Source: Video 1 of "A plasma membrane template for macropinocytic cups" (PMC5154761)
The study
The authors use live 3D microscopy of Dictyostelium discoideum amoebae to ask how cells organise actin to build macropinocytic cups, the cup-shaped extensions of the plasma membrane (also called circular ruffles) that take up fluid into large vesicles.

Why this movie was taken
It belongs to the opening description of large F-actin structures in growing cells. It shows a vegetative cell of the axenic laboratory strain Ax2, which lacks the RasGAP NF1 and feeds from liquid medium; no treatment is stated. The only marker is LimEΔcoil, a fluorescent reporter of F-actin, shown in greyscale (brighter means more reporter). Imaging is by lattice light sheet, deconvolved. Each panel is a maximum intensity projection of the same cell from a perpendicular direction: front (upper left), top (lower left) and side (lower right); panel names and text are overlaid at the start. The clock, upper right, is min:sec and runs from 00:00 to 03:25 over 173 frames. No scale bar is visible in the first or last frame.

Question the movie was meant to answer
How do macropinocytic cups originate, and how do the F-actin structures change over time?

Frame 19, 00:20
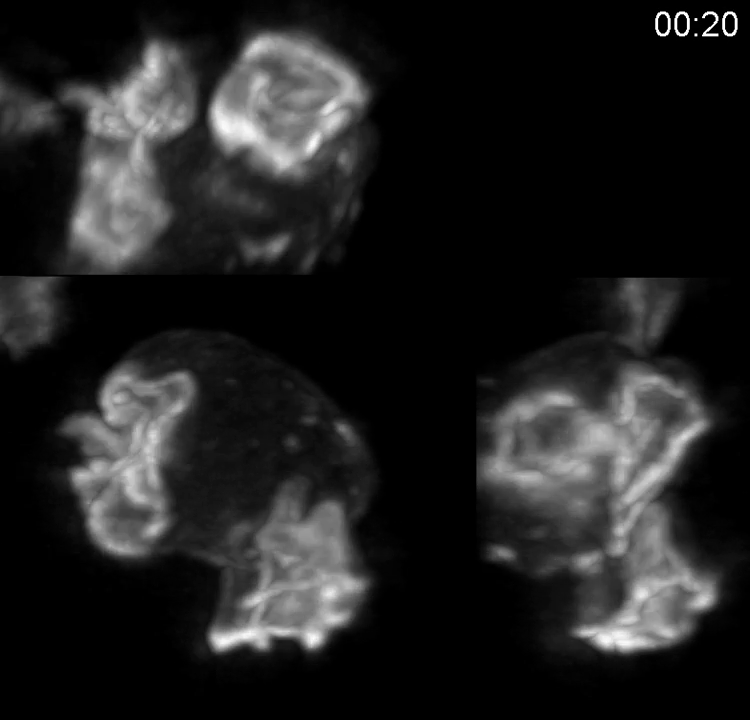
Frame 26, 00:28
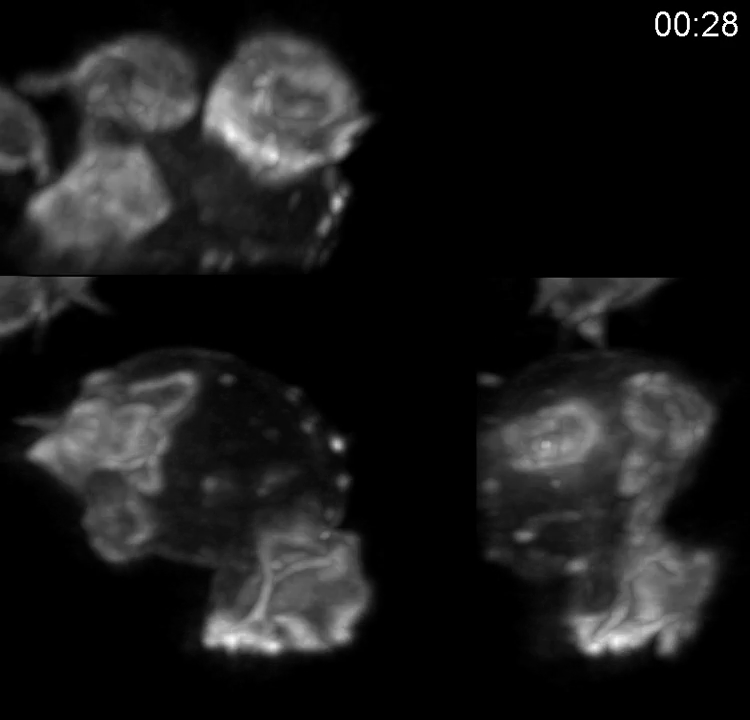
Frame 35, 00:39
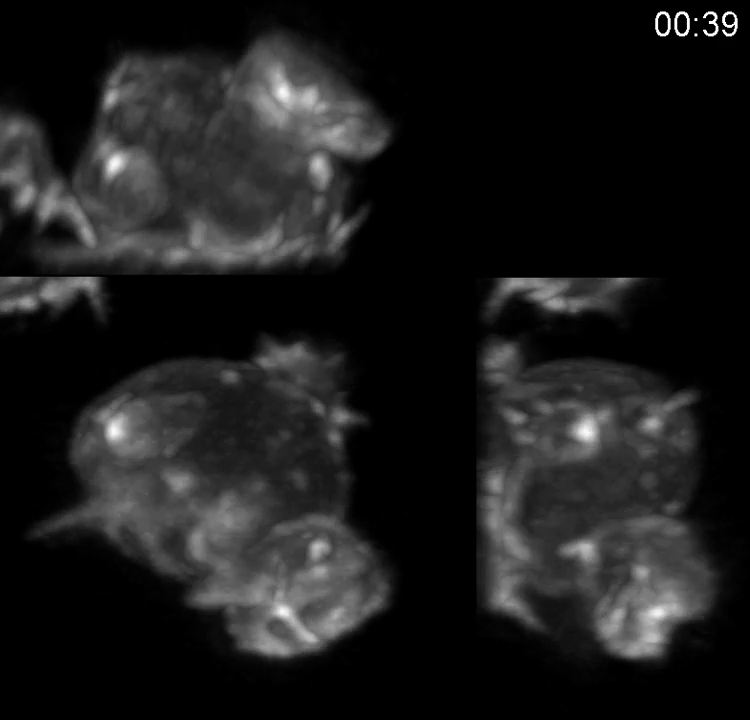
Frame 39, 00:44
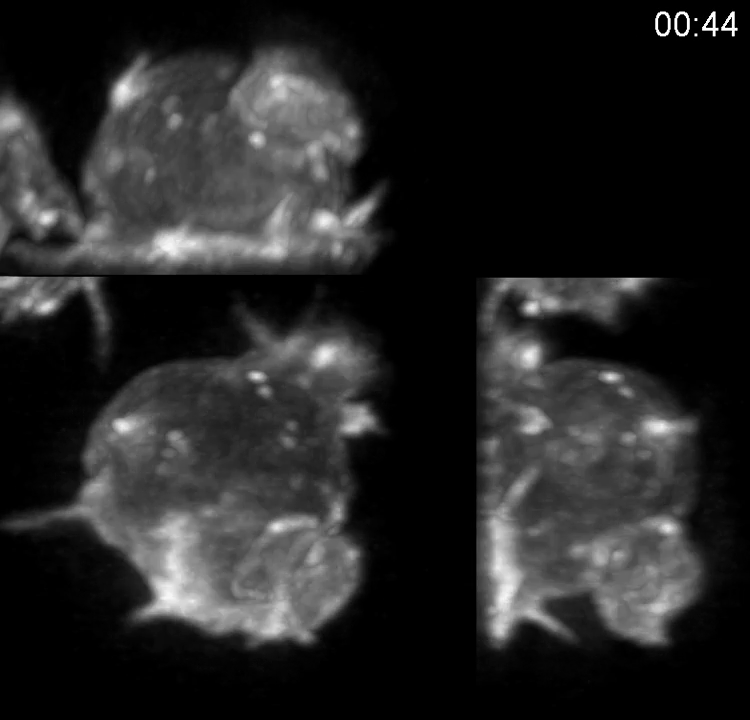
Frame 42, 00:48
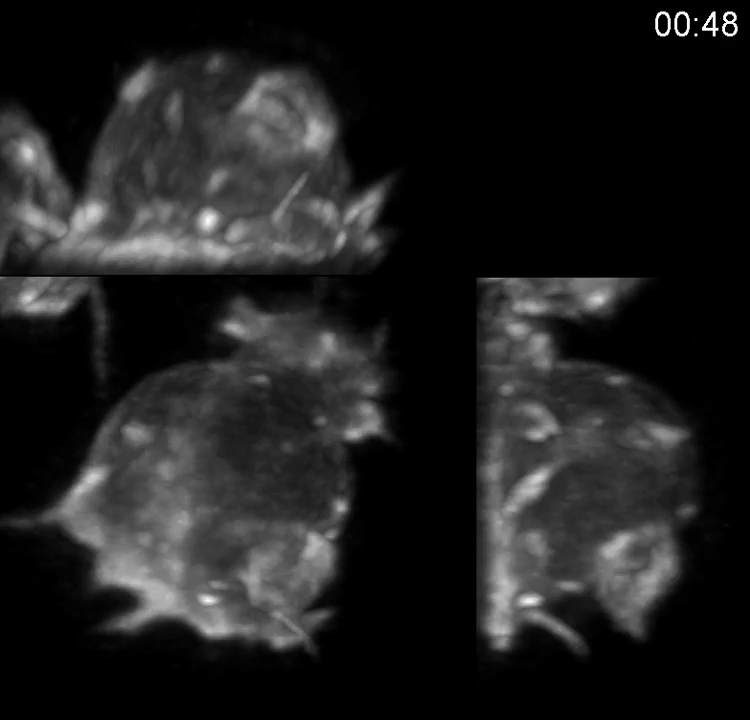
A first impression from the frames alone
A compact F-actin focus sits at the junction when a cup divides. Frames: a bright spot flashes at the waist at about 00:22, before the two far-flank cups part by 00:25. A compact knot lies inside the far-flank cup, near the junction with the new lobe, at about 01:43, before that lobe is joined only by a thin waist at 01:57. At 03:19-03:25 a bright spot again marks the waist between two lobes, but the movie ends before any division. Knowledge: lobed cups and multiple macropinosomes are reported. Inference: splitting may be an active, focal process (inward actin growth or contraction at one point) and not just passive folding.

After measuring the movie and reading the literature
Bright actin spots not shown to mark division
In one amoeba, three bright actin spots near pinched feeding cups are real points in 3D, but none of the three was both at the pinch and followed by division, and spots as strong occur in most frames, so a role in splitting is not shown.

The tests that would settle this were not run: whether bright spots are commoner at dividing junctions than elsewhere on rims, and how often a spot predicts division. What follows concerns three spots in one cell, and a mechanism cannot be read from a single F-actin reporter.

Dictyostelium often makes new feeding cups by splitting old ones. The first reader saw compact F-actin spots at junctions and suggested an active, focal cut.

The spots exist. The three panels are projections of one volume; all three spots have one consistent position and brightness, while mismatched panels give no matches. They are not simply crossings in projection. Timing by brightness is unreliable because each frame appears rescaled.

None of the three was both at a junction and followed by division. The 00:22 spot is a stretch of wall on the upper daughter, about 30 pixels from the waist. The 01:43 spot is a short rod within the large cup, roughly 50-60 pixels from the later gap, by eye. The 03:19-03:25 spot does sit at a waist, but the movie ends undivided.

Timing in the first episode is mixed. Waist signal was already falling, 0.75 to 0.54 of lobe level over frames 14-19. Waist width, however, held at 67 pixels until frames 21-22 and then dropped to 15 by frame 27, just after the spot. That is what a focal cut would predict, though it is one event.

Comparable foci occur in 156 of 172 frames, and the claimed ones are 3 of 71 tracks. Many lie on the near cup, which shrinks without a division being seen (supplied frames). This speaks against a distinctive marker, with limits: the tracks were not sorted by place, the threshold was close to the claimed values, and two further tracks lie near dividing regions. In the one other splitting cup followed, Video 2, I saw no compact spot at the gaps, but frames are 3 s apart. Video 3 has 2.83 foci per frame, with splits unscored.

My reading, at about 70%, is ordinary dense spots of the cup scaffold; a focal cut stays at about 12%. A later study, opened by keyword, could not detect myosin-II in cups, which weakens contraction only, and found F-actin foci at cup birth, not division. The source paper reports splitting and shows the second event in Figure 1A, with panels either side of the spot. Figures 2-7 were not opened. Observation partly confirmed; interpretation not supported.

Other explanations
A. Active focal cut by local actin growth or contraction: about 12%. For: spot 3's place; the drop in waist width after spot 1; the extra foci near dividing regions. Against: 0 of 3 at a junction and then dividing; spots 1 and 2 are off the junction; high background; waist signal already falling before spot 1. For contraction only: a later study could not detect myosin-II in cups and cites insensitivity to blebbistatin. Cause untested here.
B. Pure overlap in projection as the whole explanation: about 3%. Against: agreement in three views, mismatch control 0.0.
C. Two membranes too close to resolve, reading as one spot: included in the best explanation, most plausible for spot 3.
D. A seed for the new inner rim (episode 2 only): about 7%; followed by eye only.
E. Brightness rescaling: cannot create a focus ranked within its frame, but makes the 'flash' unreliable. Unassigned: about 8%.

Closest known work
Nearest opened: PMC7614961 (by keyword), Dictyostelium cups by light sheet. Same: F-actin foci in cups; in simple domains that did not split, PIP3 domains began at a pre-existing F-actin focus (11/11). Differs: foci at birth, not division; split domains were excluded from measurements.
PMC5154761 (source, opened): same movie and event; reports splitting, not foci.
PMC7616836 (opened by keyword): review; cups split and fuse; no focal mechanism in passages read.
PMC8560551 (not opened; search opening only): simulated cups with force at patch edges.
PMC3022777 (not opened; search opening only): phagocytes sensing the neck of a two-lobed particle.
Left as new: nothing established. Only the untested possibility that an internal F-actin rod seeds a partition.

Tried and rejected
Withdrawn from my first draft: that the first focus appears only after the pinch and that narrowing does not speed up (waist width says otherwise), and the 0.88 start value (search edge). A loose threshold (DoG>=22) gave 900 tracks, unusable. My first by-eye z for spot 2 (182) was wrong; detection gave 155-157. The detector has a false-match control (0.0) but no independent scoring of known foci. Close views of early Video 3 and of Video 7 were refused at the call limit. No scale bar, so distances are in pixels.

